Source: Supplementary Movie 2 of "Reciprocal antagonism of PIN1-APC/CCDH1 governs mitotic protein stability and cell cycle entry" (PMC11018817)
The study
The authors ask how the protein PIN1 and the ubiquitin ligase APC/C-CDH1 relate to each other in the cell cycle of breast cancer cells, and test drugs against PIN1 and the kinase CDK4.

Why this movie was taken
It is one of a set of four (DMSO, Palbociclib and two PIN1 inhibitor treatments). Human MCF-7 breast cancer cells were treated with Palbociclib, a CDK4/6 inhibitor (4 µM in the matching figure), and followed for 4 days. Cells carry histone H2B-Turquoise, a constant nuclear marker, and mCherry-Geminin(1-110), a reporter degraded by APC/C-CDH1: more signal means less APC/C-CDH1 activity. The colours are not stated; green is probably H2B and red the reporter, so nuclei with both look yellow to orange. Single field, 10X objective, widefield, one image every 30 min, 195 frames. No clock or scale bar is visible; when the drug was added relative to the first frame is not stated.

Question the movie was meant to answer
What happens to the reporter signal, cell division and cell survival over time in cells given Palbociclib?

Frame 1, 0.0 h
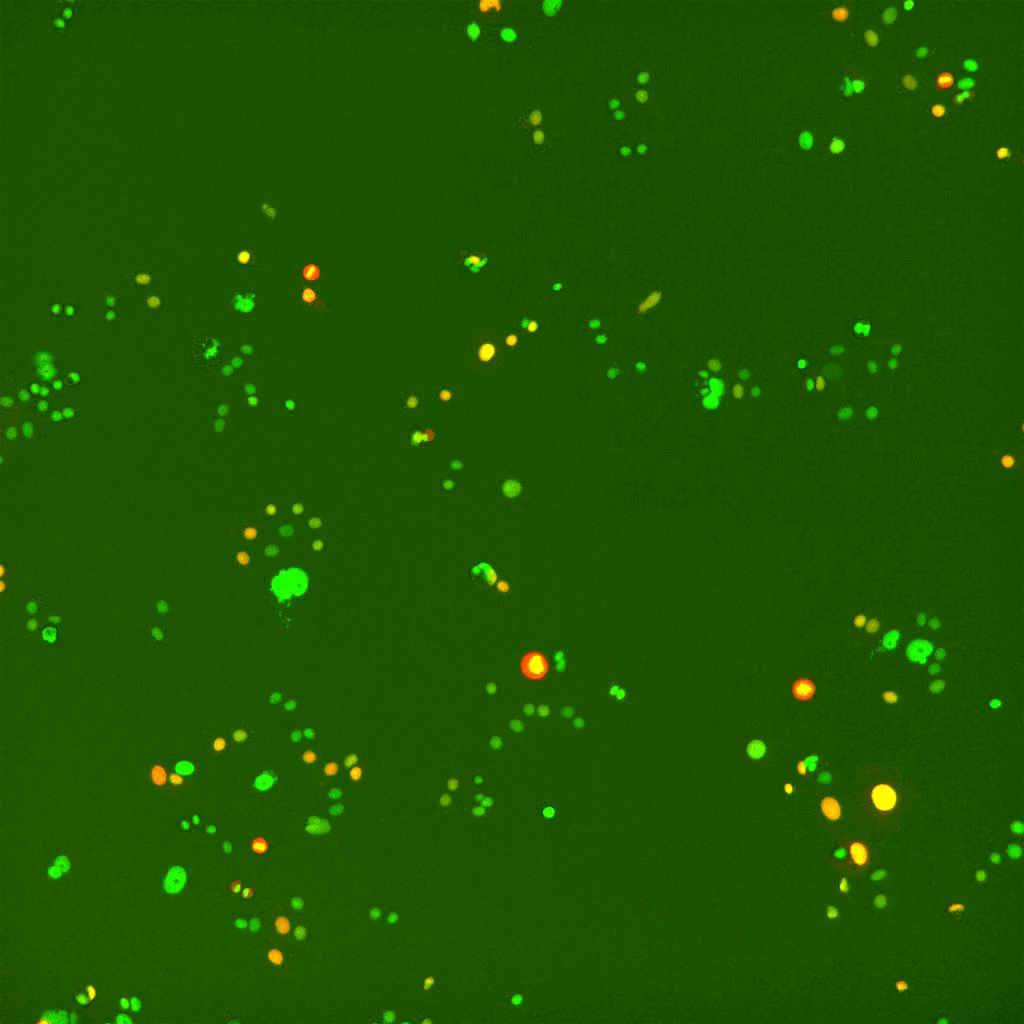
MCF-7 cells divide by alternately switching APC/C-CDH1 on and off. In G1 the ligase is active and destroys the Geminin fragment. Near S-phase entry, CDK activity and E2F-driven EMI1 shut it down, so the reporter builds up through S and G2 until APC/C destroys it again as cells exit mitosis. H2B marks every nucleus throughout. CDK4/6 normally starts this switch by phosphorylating RB, and other work suggests that CDK4 also restrains CDH1 directly. Palbociclib should therefore hold cells in G1 with the reporter low, while cells already past that commitment finish their cycle first. The movie tests whether that arrest occurs, whether it lasts, and whether cells survive it.

The population is still asynchronous and cycling. Many nuclei carry H2B with little reporter, often in close pairs that are probably recent sisters in G1, while others in the same small colonies are reporter-rich, as expected in S/G2. Several rounded cells are in mitosis: their chromatin is condensed into a bar or compact mass, and the reporter fills the cell around it because the nuclear envelope has broken down. If drug is already present, it has not yet emptied the cycle. A few very large nuclei are probably polyploid, and irregular, fragmented H2B clumps suggest some cells were dying or dead at the start.

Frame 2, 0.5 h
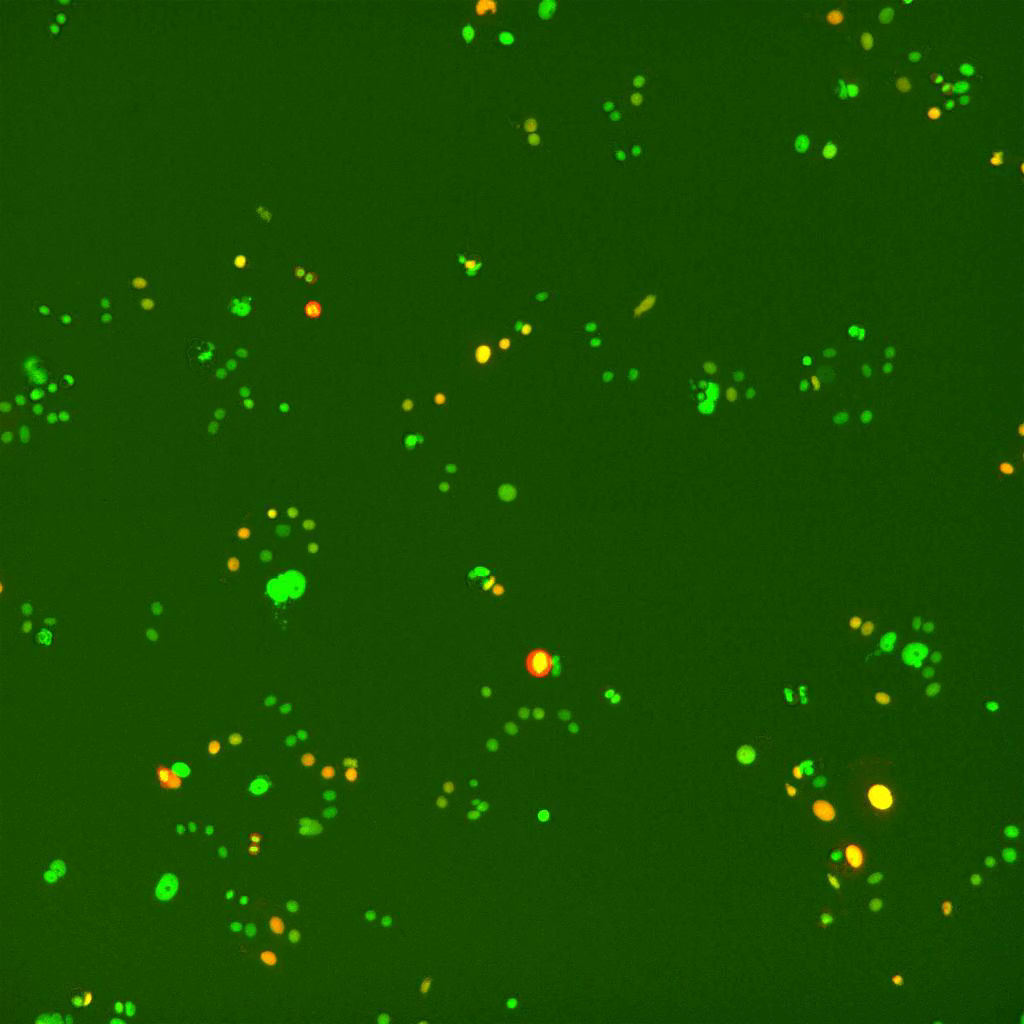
Cells already committed to division are finishing it, and APC/C is switching back on as they do. Inhibiting CDK4/6 should not block this step. The bright mitotic cell near the very large reporter-rich nucleus has split its chromatin into two separated sets and lost nearly all its reporter within 30 min, which fits rapid proteolysis rather than dilution between daughters. Three other metaphase-like cells have become close pairs with some reporter left, and a pair that still held reporter at the start has now cleared it. APC/C-CDC20 probably begins this destruction at anaphase, with CDH1 taking over as mitotic CDK activity falls.

The oversized mitotic cell keeps its condensed chromatin and full reporter, so it has not reached anaphase; extra chromosomes may be prolonging its spindle checkpoint. At least one reporter-rich cell has newly rounded into mitosis, so G2 cells are still progressing. Most interphase nuclei are unchanged, too early to show a G1 arrest.

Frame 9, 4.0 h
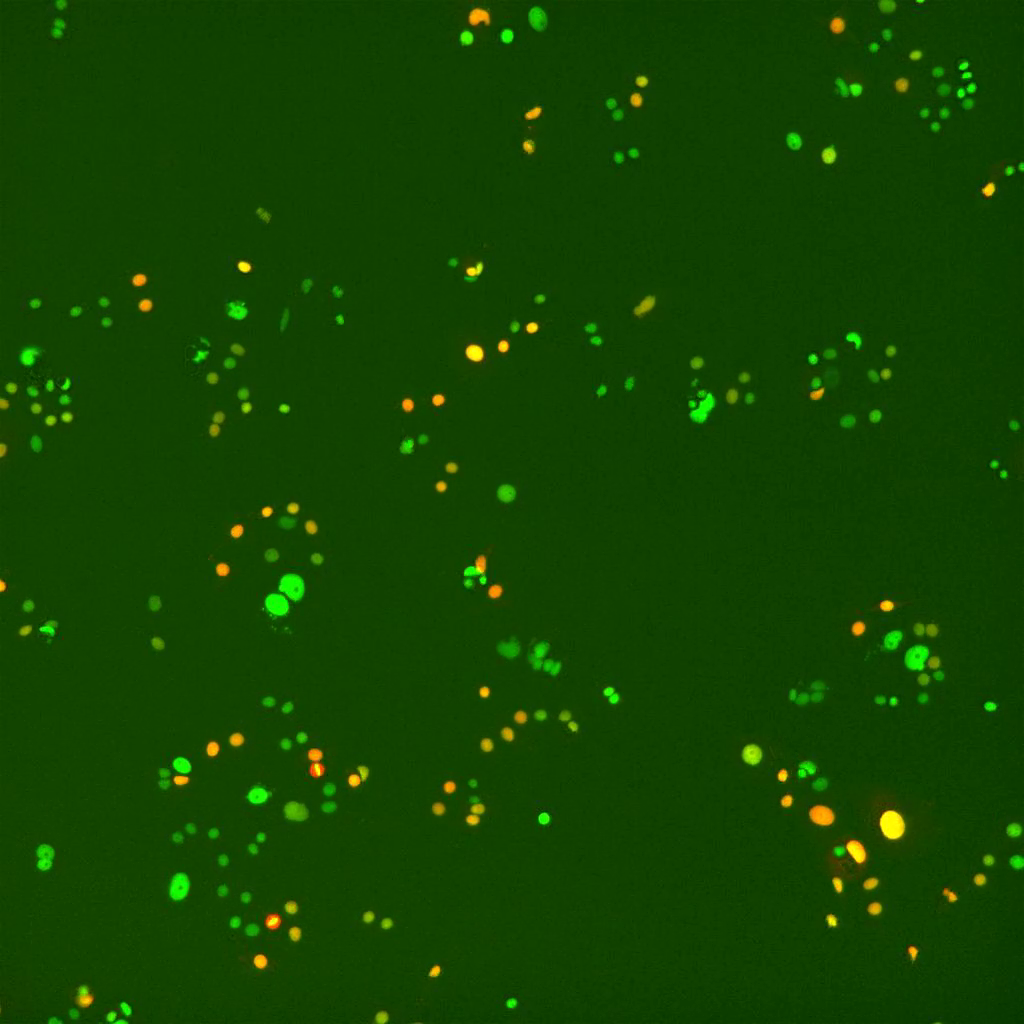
The population is still cycling at both transitions that the reporter reads. Many nuclei that held little reporter are accumulating it, including the arc of cells beside the oversized mitotic cell and several sister pairs, while neighbours stay low. That selective rise suggests APC/C-CDH1 is switching off as cells enter or advance through S phase. They had probably passed the CDK4/6-dependent commitment before effective inhibition, though a recent drug addition or CDK2 activity could also explain it.

G2 cells also keep dividing: one reporter-rich cell beside the large-nucleus colony rounds up, then becomes a reporter-poor pair within about an hour, and two others are now in mitosis with bar-like chromatin.

The oversized cell satisfied or slipped past its checkpoint: its chromatin broke up irregularly around 1.5 h, the reporter vanished by 2.0 h, and several unequal nuclei formed. This suggests multipolar segregation of a polyploid genome, with APC/C reactivated despite the faulty division. No general G1 arrest is visible yet.

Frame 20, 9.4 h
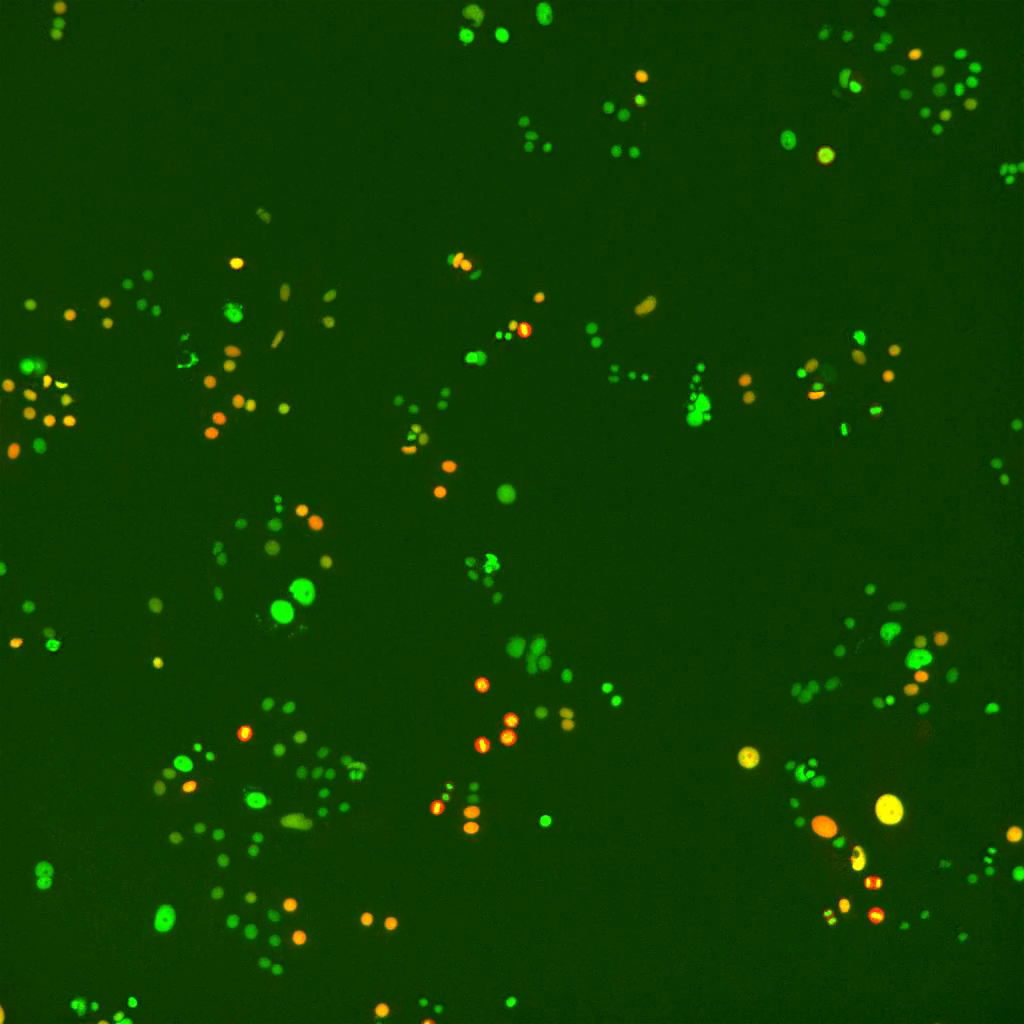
Cells already past the G1 commitment are draining through G2 and mitosis, and their daughters collect in an APC/C-active state. The arc of reporter-accumulating cells beside the unequal nuclei has ripened: four round up almost together, with condensed chromatin and reporter throughout the cell. Their synchrony suggests related cells that were probably already in S phase when first seen. Two sisters near the large-nucleus colony enter mitosis about an hour apart; one has become a reporter-poor pair, the other is still metaphase-like.

Daughters born around 5 h remain low more than four hours later. That fits a G1 arrest but also ordinary G1, so it does not yet show drug action. Several low cells in the colonies near the left edge have become reporter-rich, so some APC/C inactivation continues, perhaps in cells committed before CDK4/6 was blocked.

One large reporter-rich cell rounds up near 7 h and ends as two touching, reporter-poor H2B masses, suggesting incomplete separation. The largest nucleus keeps its reporter without dividing.

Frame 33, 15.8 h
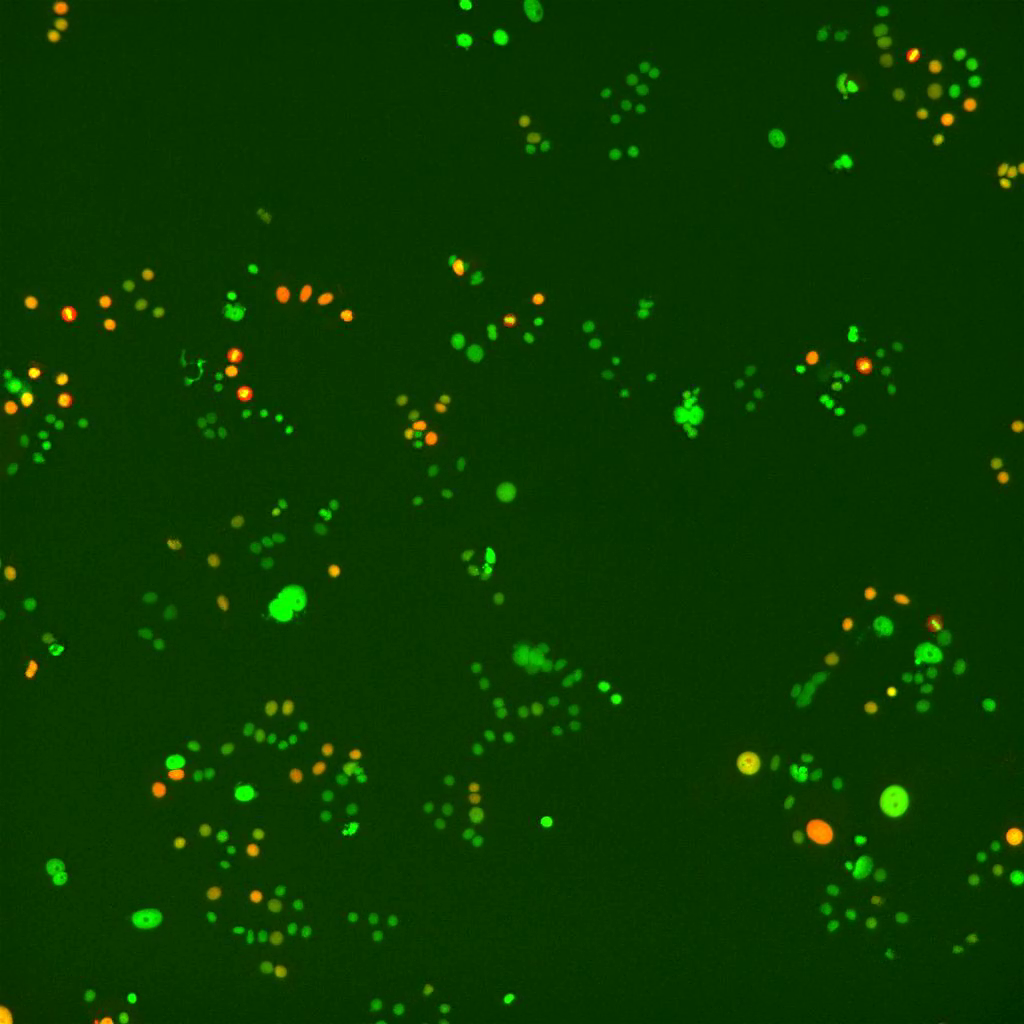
The population is still running both halves of the cycle, so no general G1 arrest has set in. The four mitotic cells of the arc have divided, and their daughters have stayed reporter-poor for several hours. Two reporter-rich pairs in the lower colonies have likewise given rise to low cells. Yet many nuclei that were low at 9.4 h, including the upper-right colony and the right-edge clusters, now accumulate Geminin, and several cells are in metaphase. The matched DMSO field is cycling in the same way at this time, so the simplest reading is that effective CDK4/6 inhibition has not begun; bypass of an active block is possible but not needed.

The largest nucleus no longer keeps its reporter: between about 12.4 and 15.8 h the signal falls by roughly two-thirds while its H2B stays constant and no mitosis is visible. Its large neighbour stays rich. This suggests APC/C-CDH1 reactivation from G2, although reduced reporter synthesis is possible.

Division also fails in places. A long-rounded cell near the upper-right colony becomes an irregular, reporter-poor clump, consistent with death or failed exit. A large elongated cell enters mitosis near 12.9 h and leaves two lobed, touching H2B masses, which suggests incomplete segregation.

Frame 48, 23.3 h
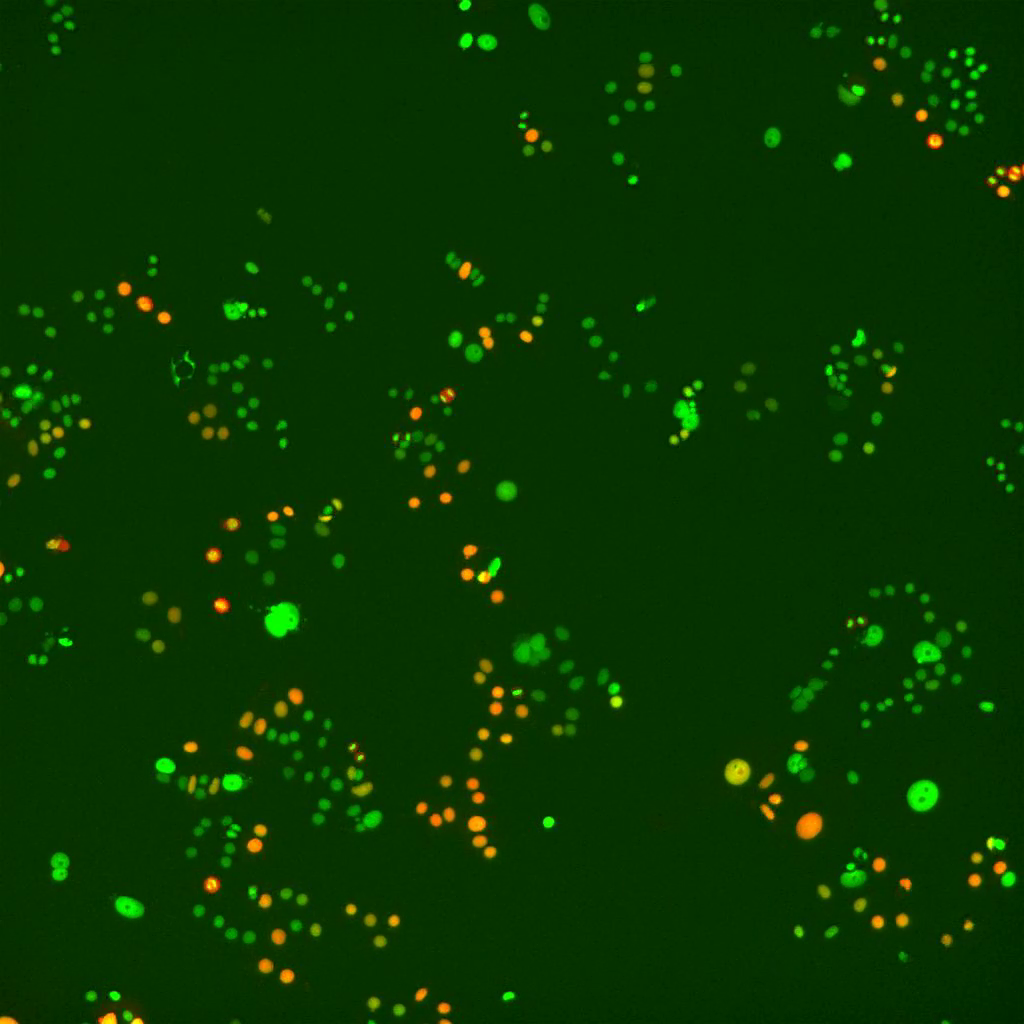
Cells are still passing through both APC/C switches, so no general G1 arrest has been imposed by 23 h. The upper-right colony has largely moved from reporter-rich to reporter-poor as its cells divided. The row of four reporter-rich cells above the centre-left colonies entered mitosis one after another from about 18.8 h and had all become low daughters by 21.3 h.

Other cells are taking the opposite step: most of the lower-centre colony, low at 15.8 h, has accumulated Geminin steadily from about 17 h, and faster after about 19 h, as expected when APC/C-CDH1 switches off. Three nuclei beside the large bright clump carried intermediate reporter at 15.8 h and are now rounded in mitosis, showing that S/G2 progression also continues. The field is growing and roughly a third of nuclei are reporter-positive, as in the matched DMSO and PIN1-inhibitor dishes, so inactivation this late is more easily explained by drug not yet acting than by escape from it.

The very large nuclei still do not divide. The largest finished clearing its reporter by about 19 h while remaining a single, slowly growing nucleus, whereas its two large neighbours keep theirs. These cells are probably polyploid, and at least one has returned to an APC/C-active state without mitosis.

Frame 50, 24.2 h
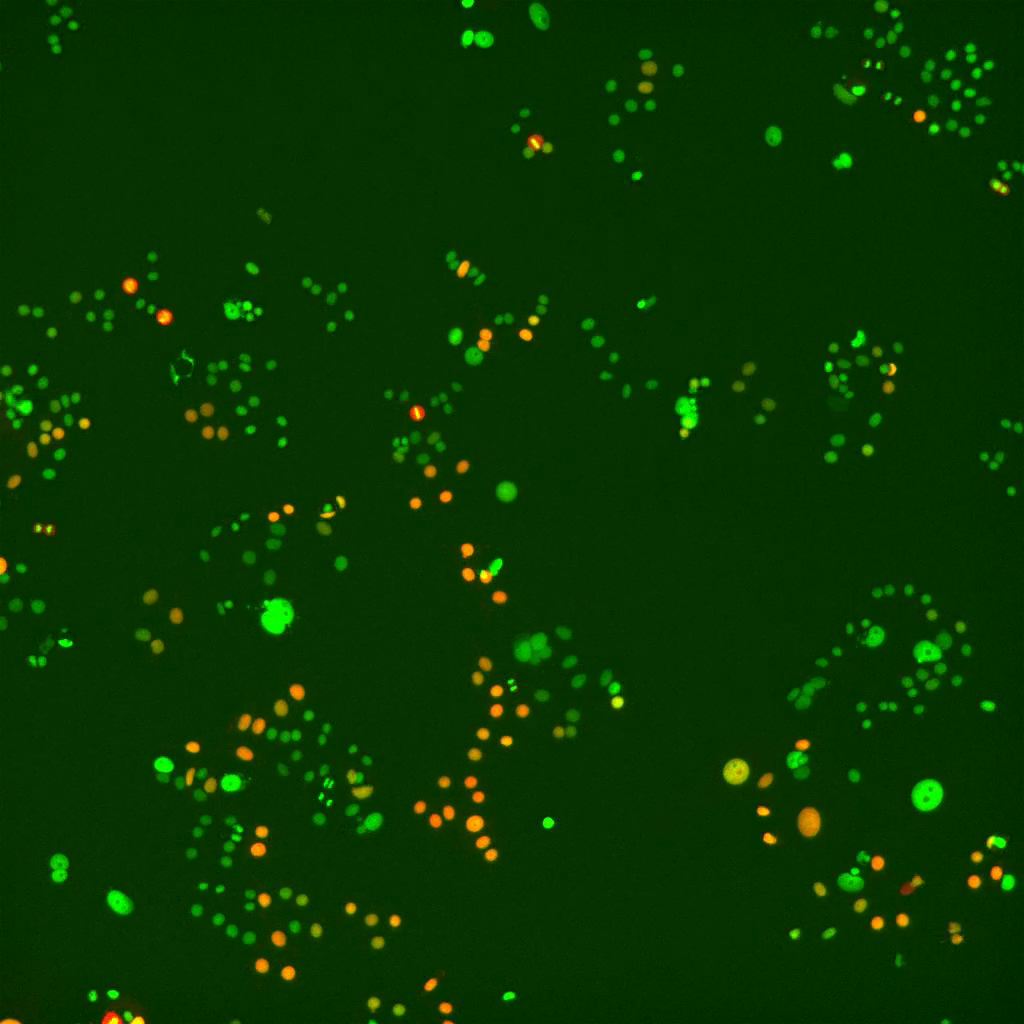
Cells are completing mitosis quickly, so the G2-to-G1 half of the cycle is working, whether or not Palbociclib is already present. All three rounded cells beside the large bright clump have divided into reporter-poor pairs within an hour. One still held reporter around its separated chromatids at 23.8 h and had cleared it by 24.2 h, so destruction finishes after anaphase begins, as expected if APC/C-CDC20 starts it and CDH1 takes over. Several reporter-rich cells near the upper-right colony and right edge have also divided, while a left-edge cell goes from metaphase to separated chromatids.

CDK1-driven entry continues too. In the upper-left row of three, the middle cell divides and both neighbours then round up; a central cell goes from interphase to a metaphase plate.

These mitoses alone do not test the drug, because CDK4/6 inhibition acts earlier. The lower-centre colony remains reporter-rich and undivided, consistent with S/G2, and this interval is too short to judge whether the new daughters will stay in G1.

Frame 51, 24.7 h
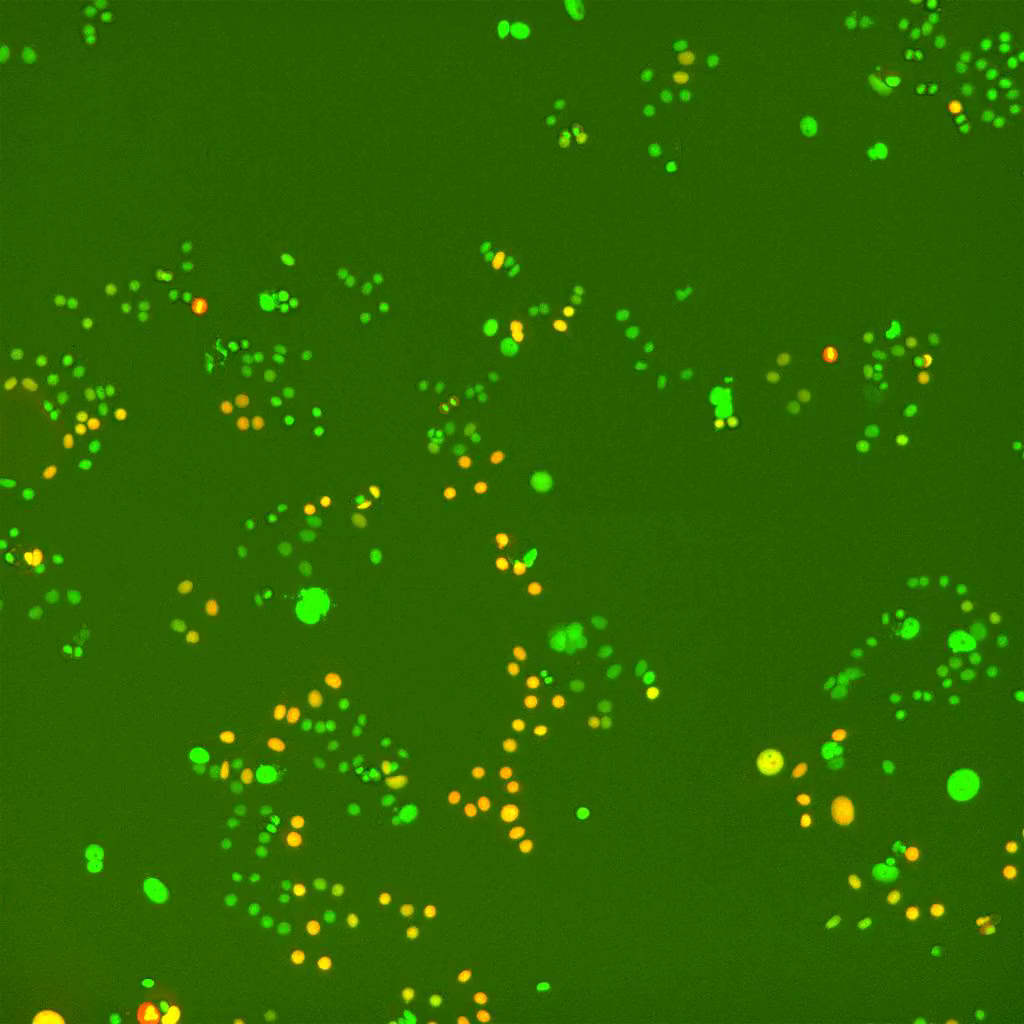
The dish was handled here, probably for drug addition or a medium change. The whole field jumps together, the background rises abruptly, and some loose dead material and a left-edge anaphase pair vanish. A metaphase cell appears beside a right-hand cluster where none lay before, so it may have detached and resettled. The DMSO and both PIN1-inhibitor dishes shift and brighten at this same time point, so the step was common to the whole experiment, as expected if every treatment, vehicle included, was added now. The background at the very start was similarly high and then declined, so fresh medium or early bleaching could contribute. If Palbociclib went in now, the previous 24 h are untreated growth, which would explain why no G1 arrest appeared.

Mitotic exit continues. The plate in the upper group, the central plate and one of the two rounded upper-left cells have become pairs that have lost much or most of their reporter, as APC/C reactivates; the other upper-left cell is still in metaphase. Recently separated chromatid sets in the lower-left colonies are becoming compact daughter nuclei. The lower-centre colony stays reporter-rich; its altered contrast reflects the raised background, not degradation. If this is drug addition, these S/G2 cells should divide once and their daughters should stay low.

